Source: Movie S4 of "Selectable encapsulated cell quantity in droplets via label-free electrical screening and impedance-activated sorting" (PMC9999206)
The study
The authors build a microfluidic chip that encloses human MCF-7 breast cancer cells at random in water-in-oil droplets (about 40 µm), so a droplet may hold no cell, one cell or several. Each droplet is screened electrically as it passes two pairs of electrodes (40 MHz probe) in a sensing channel 30 µm wide and 20 µm high. If its signal falls within a chosen gate, a transducer is triggered to send a focused surface acoustic wave to push the droplet towards the target outlet (up); without a pulse the flow leads to the waste outlet.

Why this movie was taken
It tests the sorter on a mixture of droplets, with the aim of selecting those holding a single cell. It is a single-panel, bright-field, grey-scale view of the chip; no fluorescent label is used. The printed clock runs from 0 to 1183 ms. Scale bar 50 µm. The exact cell concentration in this clip is not stated.

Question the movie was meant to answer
What path does each droplet take after the sensing channel, and does it depend on how many cells the droplet holds?

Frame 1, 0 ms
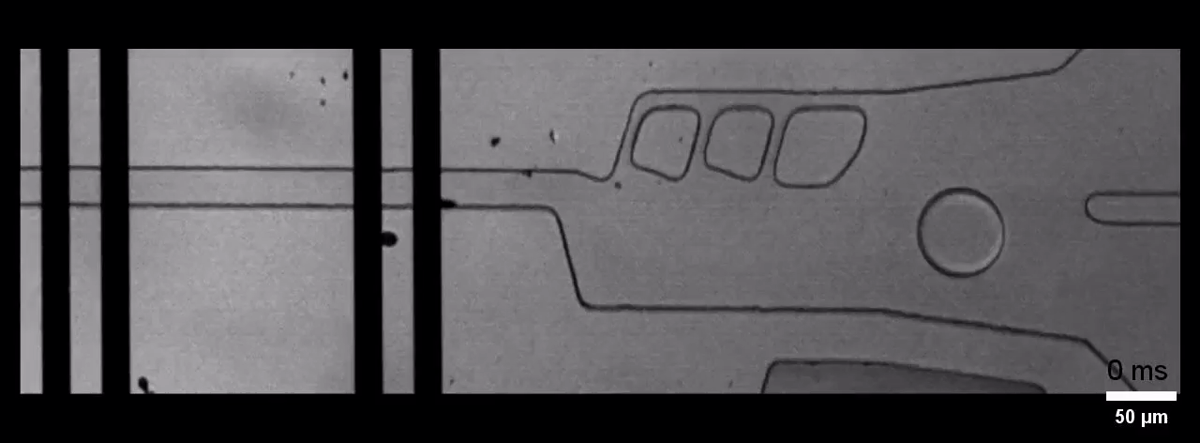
MCF-7 cells, a human breast cancer line, are carried here in water-in-oil droplets, each a separate aqueous compartment. Cells enter droplets at random, so occupancy is expected to follow roughly Poisson statistics: many droplets are empty, some hold one cell and a few hold several. The narrow sensing channel brings each droplet close to two electrode pairs, the opaque bars. From other work, a cell's membrane insulates it at low frequency, but at 40 MHz current largely crosses the membrane capacitance, so the cytoplasm also shapes the signal (PMC4463619). More cell material in the conductive medium should therefore shift the droplet's impedance and report occupancy without a label.

Downstream, the channel widens and splits around a divider. Oil flow carries an unpulsed droplet to the lower waste branch, while an acoustic pulse should push a gated droplet to the upper one. The test is whether single-cell droplets alone are deflected.

The sensing channel holds no droplet now, but one that has already been screened lies in the wide chamber ahead of the divider. It is about 62 µm wide and round, as interfacial tension makes a droplet flattened between floor and roof, and it holds no visible MCF-7 cell. Its centre is already slightly below the divider, the side that leads to waste.

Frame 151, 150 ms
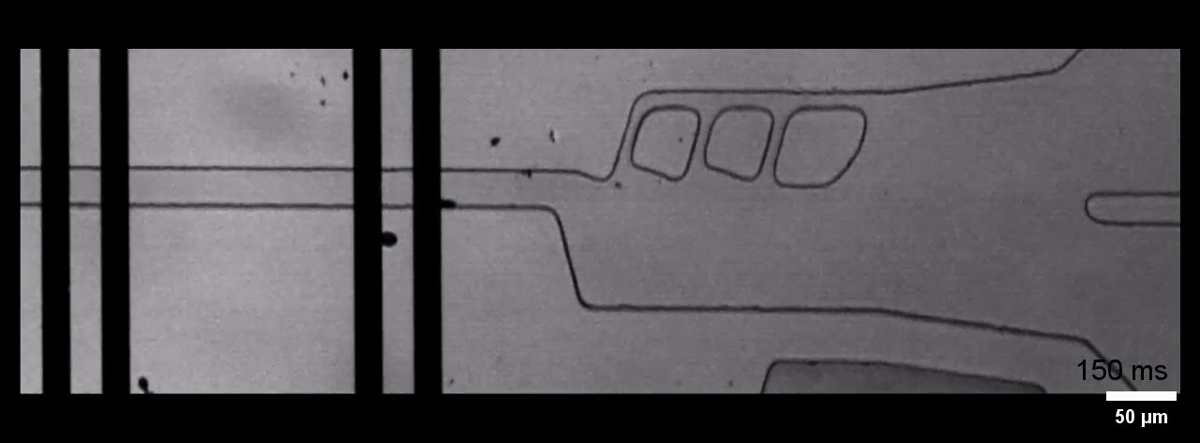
The sorter lets both empty and two-cell droplets follow the default oil flow, as expected if neither kind of signal falls within a single-cell gate. The first empty droplet slides beneath the divider and leaves through the waste branch by 24 ms. By 50 ms a second droplet has left the sensing channel carrying two refractile MCF-7 cells side by side; it passes below the divider at 76 ms and leaves by the same branch just after 80 ms.

The paired cells do not simply drop from the upper rear to the lower rear. They sweep over the top to the front by 56 ms, drift back through the interior to the rear by about 70 ms, then move along the underside, staying close together. The circulation inside the droplet therefore changes as the channel widens and the oil slows, with no sign of a push.

A third droplet, with no visible cell, lies beneath the divider by 136 ms and leaves through the waste branch by 150 ms. No droplet is deflected upward, so the two-cell droplet's path argues against sorting on cell presence alone. A single-cell droplet is still needed to test selection.

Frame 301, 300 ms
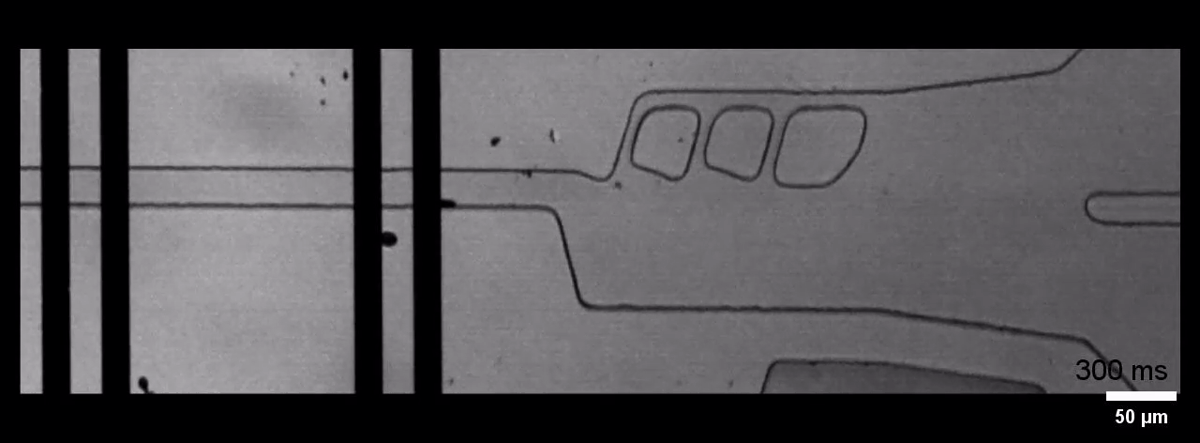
The sorter now sends a single-cell droplet to the target branch, as the gate is meant to do. This droplet carries one refractile MCF-7 cell and at 176 ms lies in the lower half of the widened chamber, on the track the earlier droplets took to waste. Just past the last post it stalls, stretches to about 1.2 times taller than wide and from 182 to 190 ms backs some 14 µm upstream while climbing about 28 µm. By 192–194 ms it is nearly round and moving downstream again, still rising on the oil flow. By 224 ms it is above the divider, and at 250 ms it is leaving through the upper branch.

Backing against the oil needs a force that lasts about 10 ms and then stops, which fits an acoustic pulse, probably radiation force with some streaming, though the pulse itself is invisible. The droplet stretches while still clear of the post and touches it only near 190 ms, so contact does not cause the shape.

The cell drifts from the upper front through the interior to the lower rear during the push, sweeps forward along the underside as the push ends, then returns to the lower rear, so the contents circulate. The droplet stays whole and the cell looks intact, though viability is untested. One deflection supports single-cell selection but needs repeats.

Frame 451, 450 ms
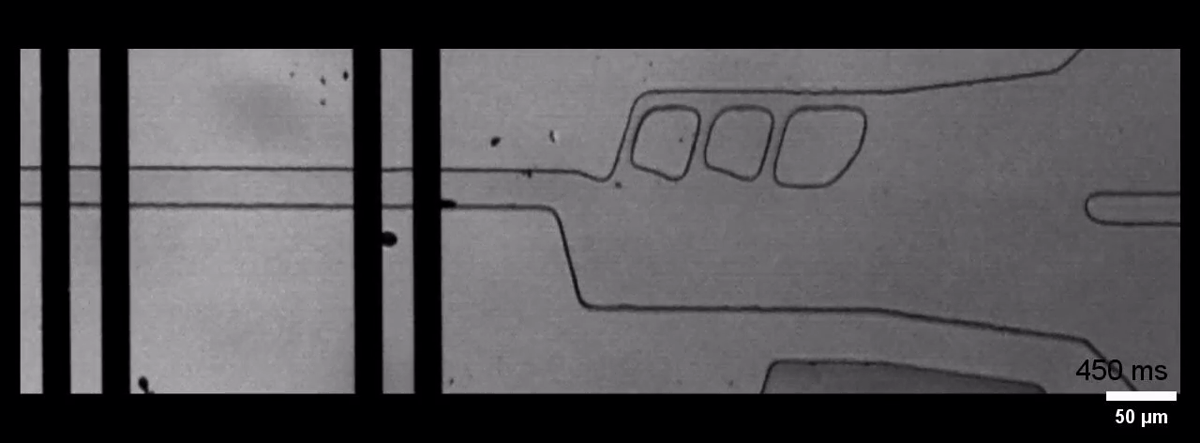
The sorter has returned to default: three droplets with no visible MCF-7 cell pass, and all three leave through the waste branch. The first is in the lower half of the chamber at 324 ms and is leaving through the waste branch at 350 ms. The third goes from mid-chamber at 400 ms to below the divider at 424 ms and has left by about 435 ms.

The second is caught during screening at 350 ms, stretched into a plug across the first electrode pair. The tight channel probably leaves little oil between its contents and the electrodes, so a cell would displace a useful share of the medium. This droplet shows none; it is round again before 376 ms, just below the divider's level, and leaves through the waste branch by about 395 ms.

Empty droplets should give only a medium baseline, outside a single-cell gate. None of the three stalls or backs up where the earlier droplet was pushed, which suggests that each pulse is brief and tied to one droplet. The run of empties fits dilute, random loading, but the sample is small.

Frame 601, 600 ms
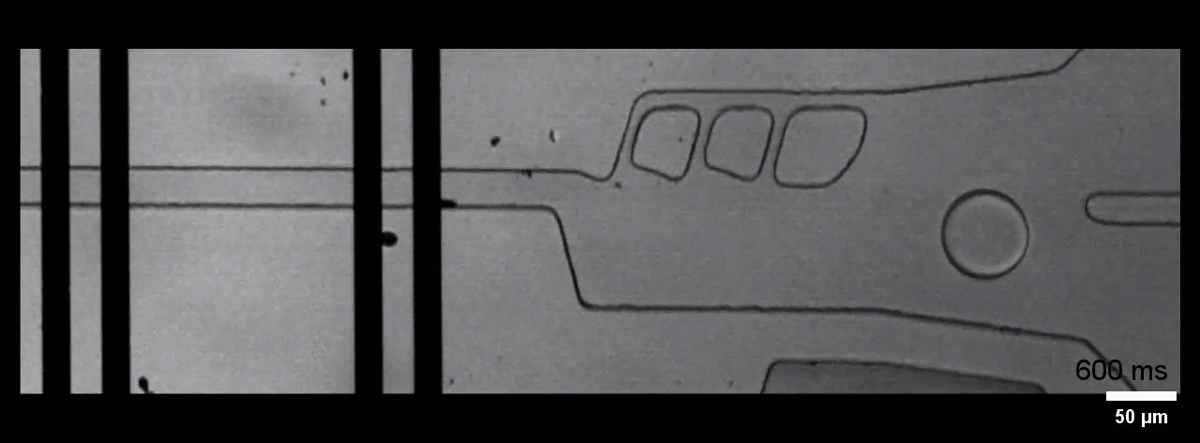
The sorter deflects a second single-cell droplet, repeating the earlier selection. This droplet, with one refractile MCF-7 cell at its rear edge, stalls just past the last post at about 470 ms and becomes about 1.2 times taller than wide. By 478 ms it has climbed about 26 µm and slipped some 9 µm upstream against the oil. It touches the post only at about 476–478 ms, after the stretching, so the shape probably comes from the acoustic push rather than contact. By 480 ms it is round and moving downstream; it is above the divider at 500 ms and leaving through the upper branch at 524 ms. The stall lies within a few micrometres of the first one and again lasts about 10 ms, as expected for a fixed acoustic focus and a set pulse length.

The cell stays near the rear edge during the push, then sweeps along the underside to the lower front and back to the lower rear, still looking intact.

An empty droplet enters the chamber at 524 ms, while the selected one is still leaving, yet it goes below the divider and out through the waste branch by about 560 ms. The push therefore did not carry over to the next droplet. Another droplet is being screened at 576 ms; it shows no cell and at 600 ms is in the lower half of the chamber, with its exit still ahead.

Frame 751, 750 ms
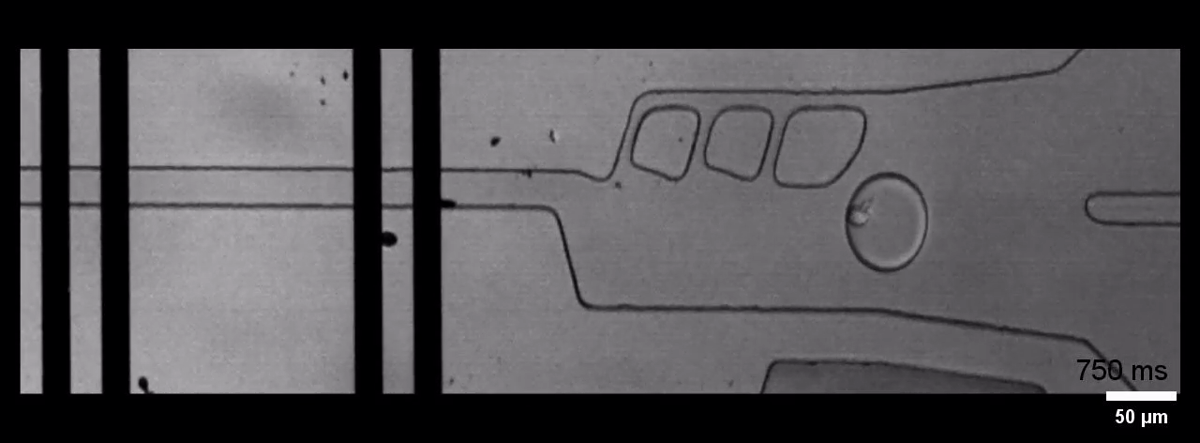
The sorter passes three more droplets by default and then starts a third selection. The empty droplet from the last note is leaving through the waste branch at 624 ms; another empty droplet, mid-chamber then, lies below the divider at 650 ms and follows it out by about 656 ms.

The next droplet is less clear-cut: from 676 to 704 ms it holds a faint, low-contrast body, duller and more granular than the refractile MCF-7 cells selected earlier, that circulates between the upper rear and upper front. The droplet passes the push site without stalling, lies just below the divider's level at 700 ms and leaves through the waste branch by about 712 ms. The body may be debris or a damaged cell, whose leaky membrane would alter its signal, or an out-of-focus cell that the gate missed.

At 742 ms a droplet follows the default track with refractile material, probably one cell with an irregular outline. By 746 ms it has reached the push site; at 748–750 ms it is about 1.2 times taller than wide, has slipped several micrometres upstream and is climbing while still clear of the post. This repeats the start of the two earlier pushes, so an acoustic push is very likely, but its branch is still undecided.

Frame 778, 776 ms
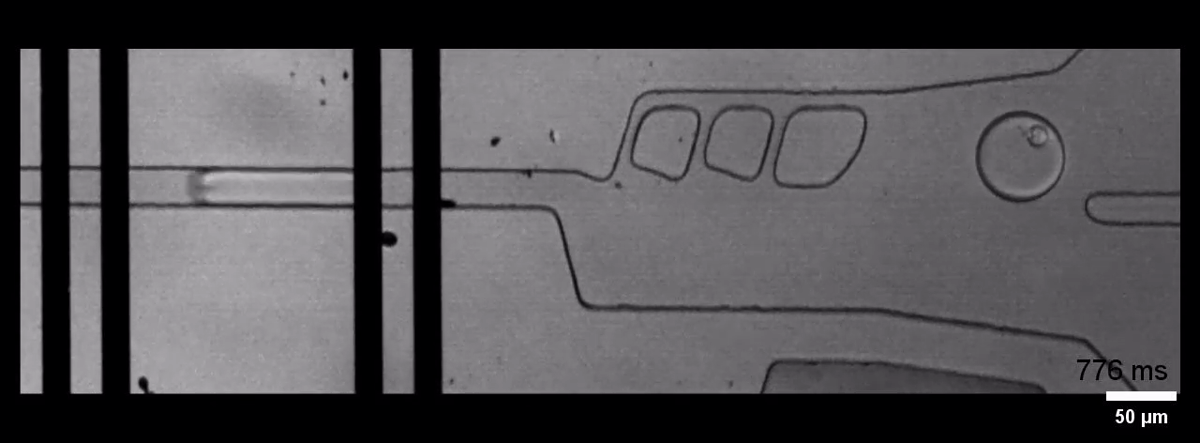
The sorter makes its third upward deflection, confirming the push suspected at 750 ms. The droplet rises about 47 µm, roughly three quarters of it in the first 10 ms, and sits above the divider at 776 ms with its exit still ahead. At first it climbs while edging about 4 µm upstream, staying about 1.2 times taller than wide; by 758–760 ms it is round and moving downstream steadily. That fits a brief acoustic force that outcompetes the oil flow and then ends, letting interfacial tension round the droplet. It touches the last post only at about 756 ms, well after it stretched, so contact may limit the upstream drift but is not needed for the shape.

The refractile material now resolves as one rounded MCF-7 cell with a small irregular fringe, perhaps a bleb or debris, so single occupancy looks more secure. The cell holds near the rear edge during the push, then moves over the top to the upper front, so the contents keep circulating after the push.

The next droplet is already being screened as a stretched plug. Its front is hidden by an electrode, so its occupancy is unknown.

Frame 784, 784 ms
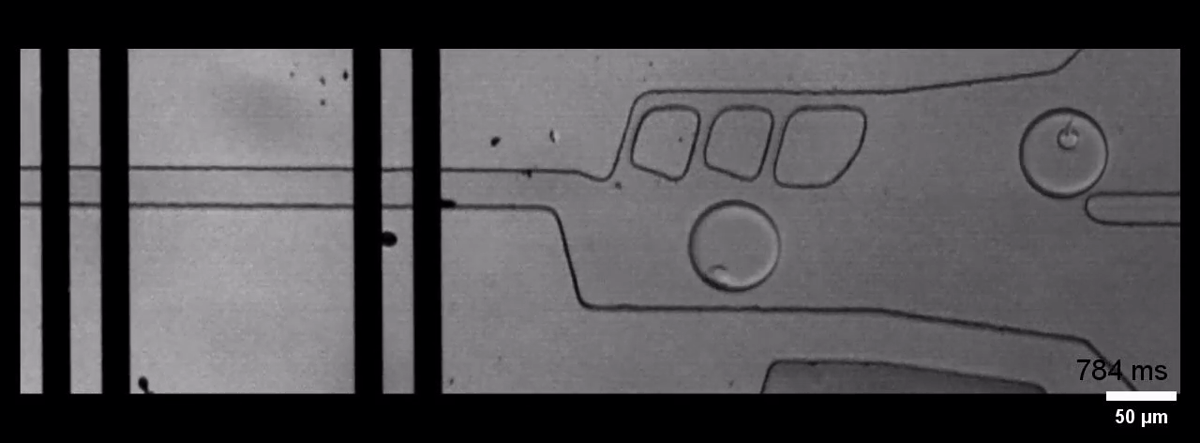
The sorter now meets a harder case: the droplet just screened also carries a cell, while the third selected droplet is still leaving. As the screened plug enters the wide chamber, interfacial tension rounds it within about 4 ms, showing one probable refractile MCF-7 cell at its rear edge. That settles the occupancy left open at 776 ms, although a second cell hidden at the rim cannot be excluded.

Its cell moves from the rear to the underside as the droplet passes through a tilted oval shape. Uneven shear at the asymmetric expansion probably turns the contents. The oil slows as the channel widens, so the droplet loses much of its speed.

At 784 ms it lies on the low default track with no upward deflection. The single-cell droplet at 176 ms was equally low before its push, so the outcome is still open.

The selected droplet drifts steadily past the upper side of the divider tip, committed to the target branch, its cell apparently intact.

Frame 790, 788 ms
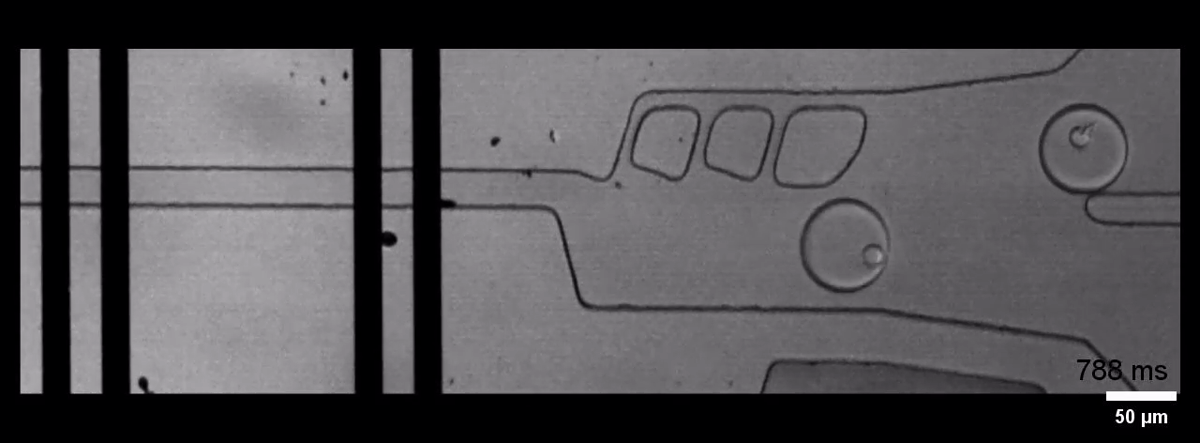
The sorter still lets this second cell-bearing droplet ride the default oil flow. It advances about 80 µm in 4 ms at steady speed with almost no sideways shift. By 788 ms it is slightly taller than wide beneath the trailing end of the last post, about 1.08 times. Droplets that were never pushed, such as the two-cell one, stretched at least as much on passing here, so local flow around the post probably explains the shape and it does not show an acoustic push.

Single occupancy is now more secure: as the contents turn, one round, refractile MCF-7 cell of roughly 15 µm comes into clear view, and no second cell appears at the rim. The cell sweeps about a quarter turn from the underside to the front, mostly in the first 2 ms. Probably the circulation set up at the expansion is weakening.

The selected droplet moves only about 15 µm along the upper side of the divider tip, probably because oil flow is slower toward that branch, so the gap between droplets is closing. Its cell's fringe turns with the cell, suggesting a bleb or attached debris.

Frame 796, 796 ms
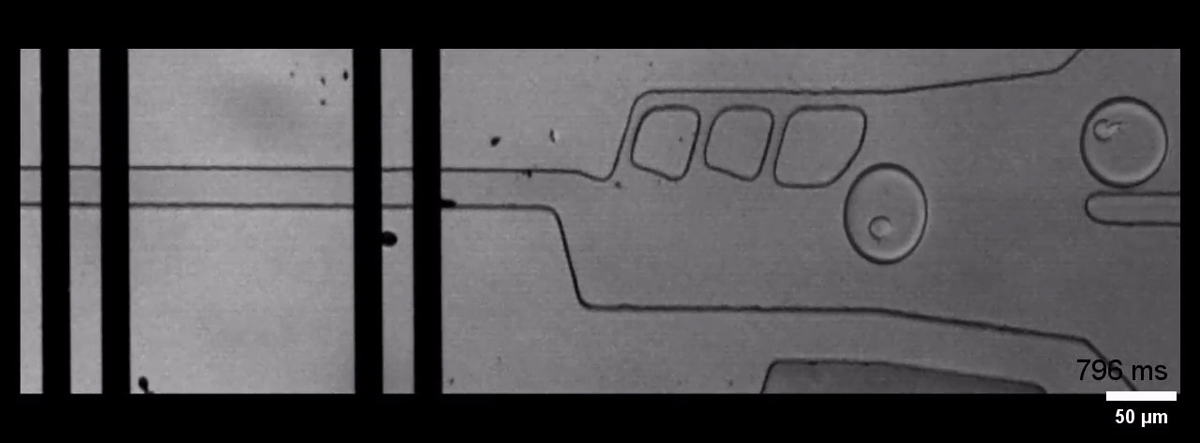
The sorter now starts pushing this second single-cell droplet. At 788 ms it had simply not been pushed yet, probably because it had not reached the acoustic focus; in another acoustic droplet sorter the pulse fires after a set delay that lets the droplet travel from detector to beam (PMC9764809). It travels about 30 µm by 790 ms, nearly stalls, then backs upstream about 10 µm by 796 ms while climbing some 22 µm. At this small scale, oil drag should cancel momentum almost at once, so stalling and reversal need a sustained force that overcomes the oil flow, probably acoustic radiation with streaming.

The droplet becomes about 1.2 times taller than wide by 792 ms while still clear of the post, as in the three earlier pushes. The MCF-7 cell drifts from the front through the lower interior to the lower rear and looks intact. The paired cells in the unpushed droplet at 56–70 ms also moved rearward here, so changing oil shear is enough to explain much of this drift; any added acoustic streaming inside the droplet is a guess.

The earlier selected droplet leaves steadily without a jolt, suggesting a local force. The new droplet is only level with the divider, so its branch remains undecided.

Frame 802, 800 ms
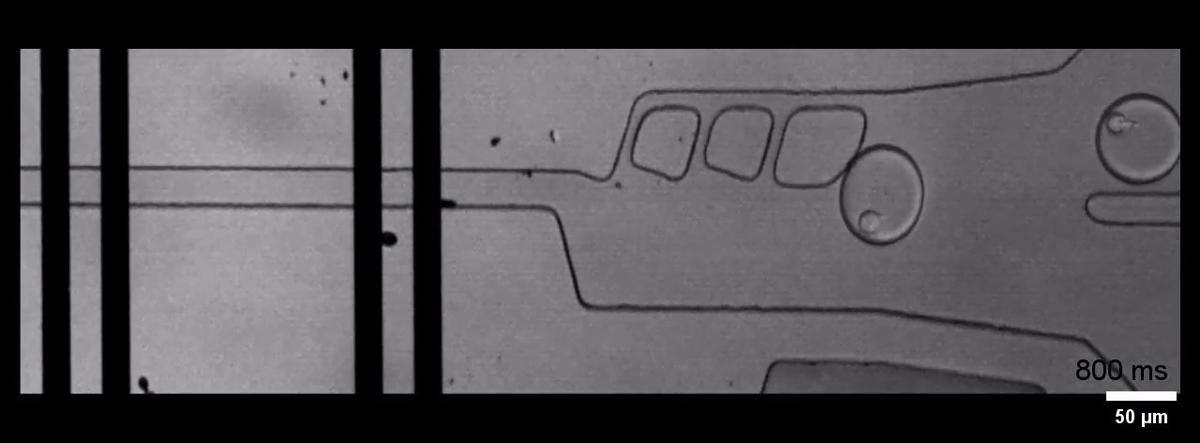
The acoustic push is still acting on the second single-cell droplet, which climbs about 13 µm at a nearly constant rate while edging another 3 µm upstream. Continued movement against the oil flow implies that the force is still on. The droplet stays about 1.2 times taller than wide throughout and reaches the last post only by 800 ms, so contact follows the stretching here. The post may now limit further upstream drift.

The MCF-7 cell does not keep pace: it rises only about 4 µm, so within the droplet it moves from the lower interior to the lower rear rim. Internal circulation, driven by oil drag or acoustic streaming, probably carries it there. The cell remains single and round, with no visible damage.

The droplet's centre is now about level with the divider's upper side, making the target branch likely but not yet certain. The earlier selected droplet drifts on steadily and its front reaches the edge of view, again suggesting that the push is local.

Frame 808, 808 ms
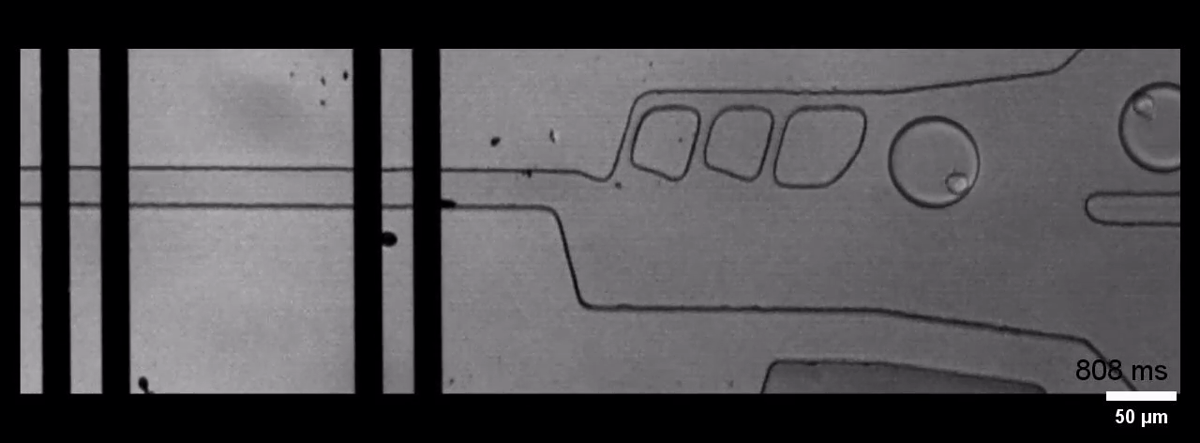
The push on the second single-cell droplet appears to end here, leaving it on a course for the target branch. Within 2 ms of clock 800 ms it relaxes from about 1.2 times taller than wide to nearly round and starts moving downstream again, reaching a steady 10 µm or so per 2 ms by 804 ms. Interfacial tension can restore the shape, and oil drag can regain control, only once the opposing force has weakened. Counting from the stretch at 792 ms, the force acted for about 10 ms, matching the earlier pushes. The droplet still rises about 23 µm, fastest from 802 to 804 ms and then more slowly. Stored momentum is negligible at this scale, so oil flowing toward the upper branch probably carries it, although a fading push is possible.

The MCF-7 cell reverses course, sweeping along the underside from lower rear to lower front and resuming the sense of rotation seen before the push. The cells in the first two selected droplets made the same forward sweep once released, so it probably follows from oil shear on a droplet that is moving off again. The cell looks intact.

The droplet's centre is clearly above the divider, with its exit still ahead. The earlier selected droplet is leaving through the upper branch.

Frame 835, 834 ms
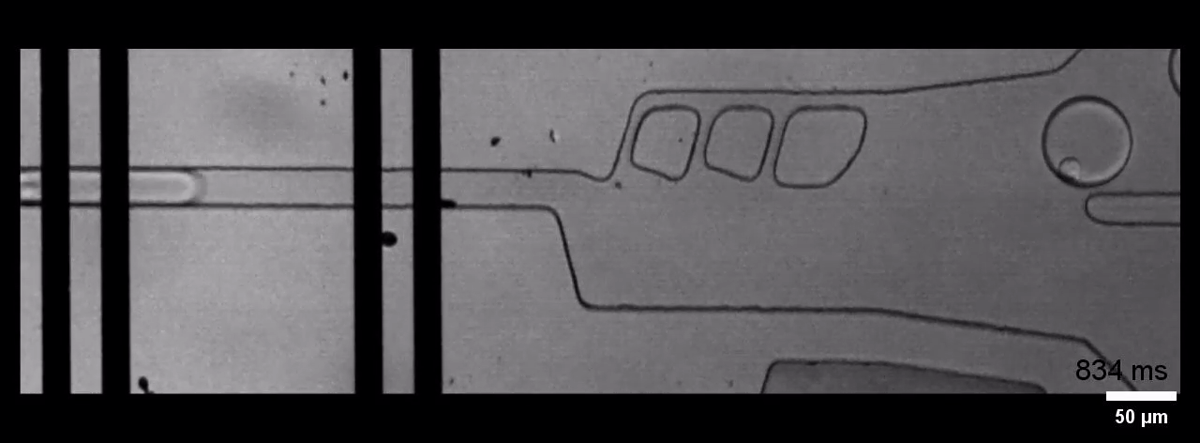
The second single-cell droplet is now committed to the target branch, the fourth upward selection overall. By 834 ms its front half overlies the divider and its lower edge just clears it. It slows from about 5 to 2–3 µm per ms near the fork, fitting slower oil flow toward this branch. Its rise nearly stalls, then resumes as it reaches the divider. Oil streamlines diverging there probably lift it, with no sign of a renewed push.

The round MCF-7 cell moves back along the underside from lower front to lower rear, reversing its previous sweep. Internal circulation therefore probably changes with local oil shear, and rearward movement alone does not indicate acoustic streaming. The cell looks intact, with a slight irregular fringe at times.

The earlier selected droplet has almost left through the upper branch. Another plug enters screening between 830 and 834 ms, its front already past the first electrode pair. Refractile detail near its rear could be a cell or its rear interface, so occupancy is unresolved.

